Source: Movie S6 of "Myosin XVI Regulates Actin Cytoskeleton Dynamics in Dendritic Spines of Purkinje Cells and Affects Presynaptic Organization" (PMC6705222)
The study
The authors culture dissociated cerebellar cells from embryonic mice, transfect them with plasmids expressed only in Purkinje cells, and image live spines to test how myosin XVI, the WAVE regulatory complex, Arp2/3 and formins bear on spine actin.

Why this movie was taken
It is the treated example of a pair; the control (FusionRed alone) is a separate movie. The wild-type Purkinje cell expresses FusionRed-tagged WAVE1 lacking its VCA domain, the part that activates Arp2/3, as a dominant negative. GFP-actin labels actin and accumulates in spines. Single grey panel; the red channel is not shown. Spinning disk confocal, 100x objective, 14-15 days in vitro, 37 °C, one frame per second, clock in min:sec from 00:00 to 02:29. Scale bar 2 µm. Such movies were recorded during photobleaching experiments, with shape and dynamics measured in unbleached spines; whether any spine in this field was bleached is not stated.

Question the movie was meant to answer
What are the shape, size and actin signal of the spines in a cell expressing this construct, and how, if at all, do they vary over two and a half minutes?

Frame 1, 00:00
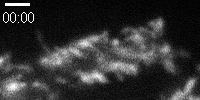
This Purkinje cell dendrite carries closely packed spines, the small protrusions that receive excitatory synapses, and filamentous actin holds them in shape. GFP-actin is therefore brighter in the spines than in the dim dendritic shaft, which seems to run through the darker middle of the cluster, though the signal reports actin amount and cannot separate filaments from free monomer. Spine actin normally turns over within seconds to minutes. From other work, WAVE1 in the WAVE regulatory complex uses its VCA domain to switch on Arp2/3, which nucleates branched filaments and is thought to expand spine heads, while formins build unbranched ones. WAVE1 without VCA should occupy the complex without activating Arp2/3, so the experiment asks what spines look like when this route is weakened.

At the start the spines are well filled with actin. Many are elongated, finger-like or irregular, roughly 1 to 2.5 µm long, with few clear round heads on thin necks, and actin is patchy within them. One faint, hair-thin process, probably a filopodium, leaves the end of the long upper group. Crowding and overlap blur some boundaries, and one frame without the control cannot attribute these shapes to the construct or show how fast they change.

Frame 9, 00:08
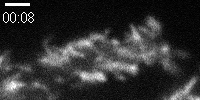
Spine actin is moving within seconds, mostly at the edges of spines. In the upper group beside the shaft, one spine with a broad actin patch starts with a faint, curved side arm. By 00:02 the arm has left its place, and actin has appeared in a pointed projection about half a micrometre high on the same spine; the tip then narrows while actin stays concentrated at its base. Because the arm is lost as the point appears, existing actin probably swung upright. Polymerisation at the tip with disassembly of the arm, or tilting through the focal plane, could contribute. The neighbouring head, at the outer end of the group, changes from blocky to an oblique oval.

The presumed filopodium stays long and straight until about 00:04, then swings toward the spine group and is roughly half as long by 00:08, by retraction or by leaving focus. The elongated spines below the shaft barely change. Actin here is therefore still motile despite the construct; formins or remaining Arp2/3 activity could drive it, and GFP-actin cannot tell which.

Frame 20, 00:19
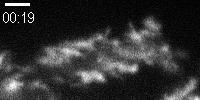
The spine at the outer end of the long upper group is broadening its actin-filled tip. By 00:12 the presumed filopodium has shortened and thickened, and the gap beside it is filling. By 00:19 it has merged into a blunt end about 1.5 µm across. This gain in actin area makes simple loss of focus a weaker explanation for the shortening; probably the process retracted into a spreading head, though overlapping neighbours could tilt together. Alongside it, actin regroups into a compact wedge, distinct from the strand along the outer edge.

Actin also shifts inside other spines: the short, bright one below the shaft goes from a bar to a notched, two-lobed shape, while the pointed projection thins above its dense base. A fine tip sharpens at the opposite end of the upper group. Most spines keep their position and elongated form. So, with the construct expressed, some spines can still widen within about ten seconds, perhaps through residual Arp2/3 activity or formins.

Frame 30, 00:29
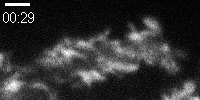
Spine actin keeps rearranging within heads whose positions barely shift, and the newly widened tip does not hold its shape. At the outer end of the long upper group, the blunt margin slopes back into a taper from about 00:22, while the outer strand bulges a few tenths of a micrometre further along. The bright actin wedge stays put and becomes better separated from that strand. The spreading at 00:19 was therefore transient. Local disassembly at one edge with polymerisation at another is plausible, though tilting of overlapping spines remains possible.

The short spine below the shaft loses its two-lobed outline and gains a blunt point on its lower side. Its elongated neighbour loses the bright spot at its tip, leaving actin more even along its length. The rod-like spine in the separate lower group develops a rounder, knob-like end. With the construct expressed, spines can thus still remodel within seconds; the nucleators responsible remain unresolved.

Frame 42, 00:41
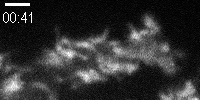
The spine cluster sends out a new, hair-thin actin process, probably a filopodium, from its outer margin at the end of the long upper group. It is just detectable at 00:31. By 00:41 it is nearly 1 µm long, and it has shifted roughly 0.7 µm toward that end. Polymerisation of bundled, unbranched actin, perhaps by formins, would suit such a thin process, but GFP-actin does not identify the nucleator. A process swinging into focus remains possible.

Beneath it, actin sorts into distinct structures: the outer strand bends around a dark gap from about 00:35, the wedge condenses into a compact focus, and the former spread tip becomes a rounder, dimmer head. Across the shaft, the short spine loses its blunt lower point, and its elongated neighbour splits its actin into two patches, regaining one near the tip. The oval head of the pointed-projection pair narrows to a peak. Filopodium-like protrusion and head reshaping thus both continue with the construct expressed.

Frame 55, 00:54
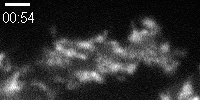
Spine actin redistributes along existing spines while the short spine below the shaft sends out a dim new arm. From a small spot at 00:41, this curved arm spreads beside the spine and is about 0.8 µm long by 00:54. It may be a thin protrusion or a neighbouring spine entering focus.

In the long upper group, the compact wedge dims and stretches while the faint tail leading from it toward the shaft gains actin from about 00:50, so by 00:54 they form one oblique band roughly 2.5 µm long. Over the same seconds the outer strand breaks into two patches and its pointed far tip shortens. Local filament turnover or sliding of existing actin could explain this; tilting of overlapping spines could too.

The short spine itself changes from a blocky mass to a longer bar as a second focus builds at one end from about 00:48. The peaked head across the cluster rounds into a hook, and its neighbour's base broadens. The presumed filopodium persists but grows no longer; its faint tip drifts outward slightly. With the construct expressed, elongated spines thus remodel without settling into compact heads here.

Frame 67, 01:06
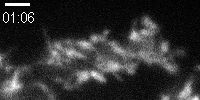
The filopodium-like process resumes moving after its pause, while the actin band beneath it comes apart. The process sweeps outward along the end of the long upper group, its tip about 0.7 µm from where it was. By about 01:00 it is a longer, straighter hair, now more than 1 µm, continuous with the spine margin. Renewed tip polymerisation with a drifting base would fit, but a process tilting into the focal plane could also look longer.

From about 00:58 the oblique band loses its bright outer end while the dim rounded head beside it gains actin spots, leaving a shorter inner wedge. Local turnover or sliding of filaments could do this, so the band was a transient arrangement. Below the shaft, the short spine's actin separates into two lobes, and its elongated neighbour loses its tip focus again. At the far end of the cluster, a broad spine end narrows into an oblique finger. Total actin signal changes little, suggesting mainly redistribution.

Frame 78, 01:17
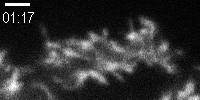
Spine actin is again being rearranged inside existing spines, and here fine processes lengthen and pivot too. The filopodium-like process leans outward, brightens and extends by about 0.4 µm between 01:06 and 01:17, as elongation or a return to focus would do. Beneath it, at the outer end of the long upper group, actin sharpens from about 01:13 into a bar roughly 1 µm long, separated from the dimmer rounded head by a darker gap.

Below the shaft, the two lobes of the short spine draw out into an arch by 01:17. They were never fully apart: the dip between them deepens until about 01:12 and then refills only slightly, while the brighter lobe loses its peak. This evening-out suits redistribution of actin, although two touching spines tilting together could look the same.

Across the cluster, the thin spike beside the hooked head begins to swing away from it between 01:16 and 01:17, widening the gap between them. The spike was already present and the neighbouring spines do not shift, so it probably bends or pivots rather than growing anew. Spine positions otherwise hold.

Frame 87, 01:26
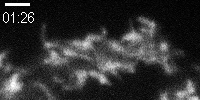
Spine actin undoes some of its recent links and gathers into local foci, while spine positions again hold. Below the shaft, the arch formed by 01:17 was transient: from about 01:22 its bridge weakens while actin builds at the free end of one arm, so by 01:26 two unequal pieces flank a dimmer junction. Disassembly at the bridge with assembly at the tip would fit, as would two touching spines separating. A faint, finger-like protrusion beside it fades over the same seconds, by retraction or defocus.

Across the cluster, the thin spike finishes swinging away from the hooked head by 01:19, its tip about half a micrometre from its earlier place, and then dims slightly. The base that carries it spreads sideways from about 01:20 to roughly 1.5 µm. The filopodium-like process keeps its length but swings about 0.3 µm to a more upright posture between 01:24 and 01:26. This speed suits pivoting at the base better than new growth. The bar beneath it shortens to a small focus at that base. With the construct expressed, remodelling therefore remains local and reversible.

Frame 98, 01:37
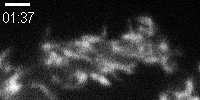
Spine actin completes the separation that began at the weakened arch, and the two parts now condense independently. Below the shaft, the bridge is nearly gone by 01:30. By 01:37 a dark gap lies between a rounder patch and a compact, oblique bar about 1.5 µm long. That the gap persists favours two adjoining spines, or two actin pools in one spine, over a brief loss of the link. Their elongated neighbour meanwhile spreads its central actin focus more evenly.

Across the cluster, the hooked head curls into a ring-like rim around a dim centre by about 01:32, while the base beside it flattens from a peak into a bar. Actin enriched at the head's edge could produce this, as could a curved, folded spine.

The filopodium-like process leans back toward the group by about 01:30 and fades, through actin loss or defocus, while the fine tip at the group's opposite end loses its small knob and becomes a thin spike. Most spines again stay in place.

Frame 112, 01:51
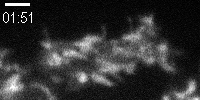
Spine actin now condenses in some spines and stretches out in others. Below the shaft, the patch left by the split rounds up from about 01:46 into a bright, compact focus about 0.8 µm across, while its partner bar dims and lengthens from about 1.5 to 1.7 µm into a taper. Local assembly or clustering of filaments in one and spreading or turnover in the other would fit. The dim curved arm beside the patch largely fades, by retraction or defocus. The dimmer head beneath the filopodium-like process also gathers its patchy actin into a rounder mass. Compact, head-like actin pools can therefore form with the construct expressed, at least briefly.

Across the cluster, the ring-like rim is lost by about 01:46, leaving a peaked head joined to its neighbour's base by an oblique strand. So short-lived a ring suits a folded spine or changing focus as well as stable edge enrichment. At the cluster's far end, the finger straightens into a continuous taper about 2 µm long. The faint filopodium-like process shortens by about 0.3 µm by 01:39, through retraction or defocus, and then swings outward again without regrowing.

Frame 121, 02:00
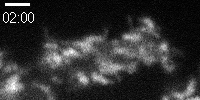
Spine actin reverses some of its recent arrangements, so compact heads here are passing states. Below the shaft, the rounded focus starts to elongate after about 01:54 and by 02:00 is an oblique patch about 1 µm long. Its partner bar shortens from about 1.7 to 1.4 µm, losing its taper and becoming blunter, with actin gathered at the end facing the gap. The gap itself persists, further favouring two separate spines or actin pools. Local turnover or sliding of filaments would fit, as could rotation of a flattened head.

In the long upper group, actin leaves the small focus at the filopodium-like process's base for a dimmer, wider bar, while the inner wedge draws in its tail and condenses by about 01:58. The head below becomes less round. At the cluster's far end, the tapered finger breaks into patches and gains a blunter tip. The filopodium-like process shows no clear growth. Even with the construct expressed, actin keeps rearranging while spine positions hold.

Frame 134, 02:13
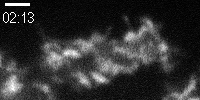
Spine actin is condensing into foci in some spines and spreading out in others. Across the cluster, the bar beside the peaked head draws in from about 02:04 and by 02:13 is a rounder focus, joined to that head by a clearer oblique strand. Below the shaft, the partner bar shortens from about 1.4 to 1.1 µm into a brighter oval, while the patch across the persistent gap lengthens from about 1.0 to 1.2 µm with little loss of brightness. Total actin signal in each place changes by only a few per cent, so filaments are probably being repacked within each spine, and the opposite shape changes make a shared focus shift less likely. Either spine could be rotating.

In the long upper group, the outer strand separates into an inner patch and a dimmer knob from about 02:06. The inner wedge flattens. The faint filopodium-like process becomes about 0.3 µm longer, mostly before it tilts outward by 02:11, so pivoting alone does not explain its change; growth or a return to focus could. The elongated spine below the shaft spreads its actin more evenly. With the construct expressed, heads keep reshaping while spine positions hold.

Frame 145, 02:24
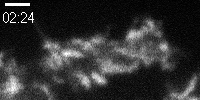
Spine actin strengthens at the root of the filopodium-like process while a second fine process abruptly changes its angle. At the outer end of the long upper group, the diffuse actin beneath the filopodium-like process gathers from about 02:18 into a bar over 1 µm long. The process stays traceable throughout and by 02:20 is a straight, outward-leaning hair about 1.5 µm long, some 0.3 µm longer than at 02:14. Filament assembly feeding a bundled process would fit, but it is so faint that a better alignment with the focal plane could explain the apparent lengthening. The rounded head below dims and loses definition, while the inner wedge lengthens to about 1.7 µm, so actin there is probably redistributing.

Across the cluster, the focus beside the peaked head spreads back into an oblong. Between 02:14 and 02:16 the thin spike on it swings about half a micrometre toward the peaked head, and it stays there, dimmer against that head, to 02:24. The neighbouring spines do not shift, so the spike itself probably pivots. Below the shaft, both condensed spines keep their gap. Compaction thus remains reversible in this construct-expressing cell, with spine positions stable.

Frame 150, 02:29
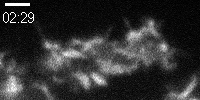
Spine actin ends the recording still mobile, most visibly in fine protrusions. Across the cluster, the thin spike leaning against the peaked head swings back outward between 02:25 and 02:26, its tip shifting roughly 0.7 µm within about a second, and it holds that angle to 02:29. The neighbouring spines stay still, and the spike returns almost to the angle it had before 02:15. This favours pivoting of one existing process at an anchored base over disassembly and regrowth. The fine tip at the inner end of the long upper group also becomes a clearer hair, while the filopodium-like process at the outer end holds its length.

The peaked head narrows into a sharper tip with a better defined side limb, perhaps through local turnover or tilting. Both condensed spines below the shaft keep their gap.

Over two and a half minutes, most spines in this construct-expressing cell stayed elongated or irregular and fixed in place, with actin moving between transient foci, bars and thin processes. Only comparison with the control can tie this pattern to blocked WAVE1 signalling.

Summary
Purkinje spines receive excitatory synapses, and actin filaments that constantly assemble and disassemble shape them; in other neurons the fast-exchanging pool turns over in under a minute (PMC4122166). This cell expresses WAVE1 lacking VCA, which should weaken WAVE-driven activation of Arp2/3, a route known to help spines enlarge (PMC5435805). GFP-actin reports where actin is, but not which nucleator acts or how much is filamentous.

Spine actin remained mobile throughout, while most spines kept their places. At the outer end of the upper group, an existing thin process shortened and the margin spread by 00:19, then tapered by 00:29. A filopodium-like process appeared there by 00:31 and reached about 1 µm by 00:41; later it pivoted and its visible length rose (01:06 to 01:24), fell (by 01:39) and rose again (02:00 to 02:20). Beneath it, actin formed a band (00:54), a bar (01:17) and a diffuse pool that gathered again by 02:24. Below the shaft, a short spine with two actin lobes sent out a dim arm from 00:41 that had largely faded by 01:51. Its lobes merged briefly near 00:41, formed an arch (01:17), and separated by 01:37 into two pieces that stayed apart. Turnover or sliding of filaments probably drove much of this, but tilting and focus shifts contributed to an unknown degree.

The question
The movie answers this partly. Spines are mostly elongated, finger-like or irregular, about 1 to 2.5 µm long, with few clear round heads on necks (00:00, 02:29). Their actin is bright relative to the shaft and patchy. Outlines and patches vary within seconds, but spine positions hold and mean signal over the cluster stays within about 2%: compare 00:00, 00:41, 01:17, 02:00 and 02:29. The clearest lasting change is the split below the shaft (01:17 to 02:00). In the paired control movie, spines look like shorter, blunter lobes set side by side and no long hair-thin process is visible. Control actin also rearranges, and its pattern stays somewhat more similar to itself over 20 seconds (correlation about 0.93, against 0.86 here). So this cell shows no sign of frozen actin. One cell of each kind, differing in focus and crowding, cannot show that the construct caused these differences. Crowding, one focal plane and no membrane marker prevent exact sizes. No spine loses its signal in place as bleached spines do in the study's photobleaching example; bleaching before the first frame remains possible.

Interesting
1. One thin spike beside the peaked head flips between two angles: near 01:17 to 01:19, at 02:15 to 02:16, and back at 02:25 to 02:26, with the tip moving about 0.5 to 0.7 µm in one to three seconds while neighbouring spines stay still. A rod of bundled actin could pivot at an anchored base, or touch and release the neighbouring head. Formins may build such processes: in fibroblasts, losing Arp2/3 raises FMNL formins and filopodia (PMC7882613). I am confident of the flips and unsure of the mechanism. Test with a membrane marker, fast z-stacks and formin inhibition, against control cells.

2. Two actin lobes, already distinguishable at 00:00, lose most of the signal between them from 01:22 to 01:33, and the gap lasts almost a minute to the end. The early dip favours two touching spines that moved apart, but one spine's actin pool could have divided. I am confident of the gap and unsure of its cause. Test with a membrane or cytosolic marker, super-resolution imaging and synaptic labels.

3. Those two pieces then change in opposite directions twice: one condenses as the other stretches (01:37 to 01:51), and the reverse follows (01:57 to 02:13), with peak brightness inversely related. From 02:00 to 02:13 each piece's total signal changes by only a few per cent, which suggests repacking of actin within each spine. They could be coupled, for example by pressing on each other, or separately regulated. Confidence is moderate, because either could be rotating. Test with volumetric intensity measurements, simultaneous calcium imaging and synaptic blockers.

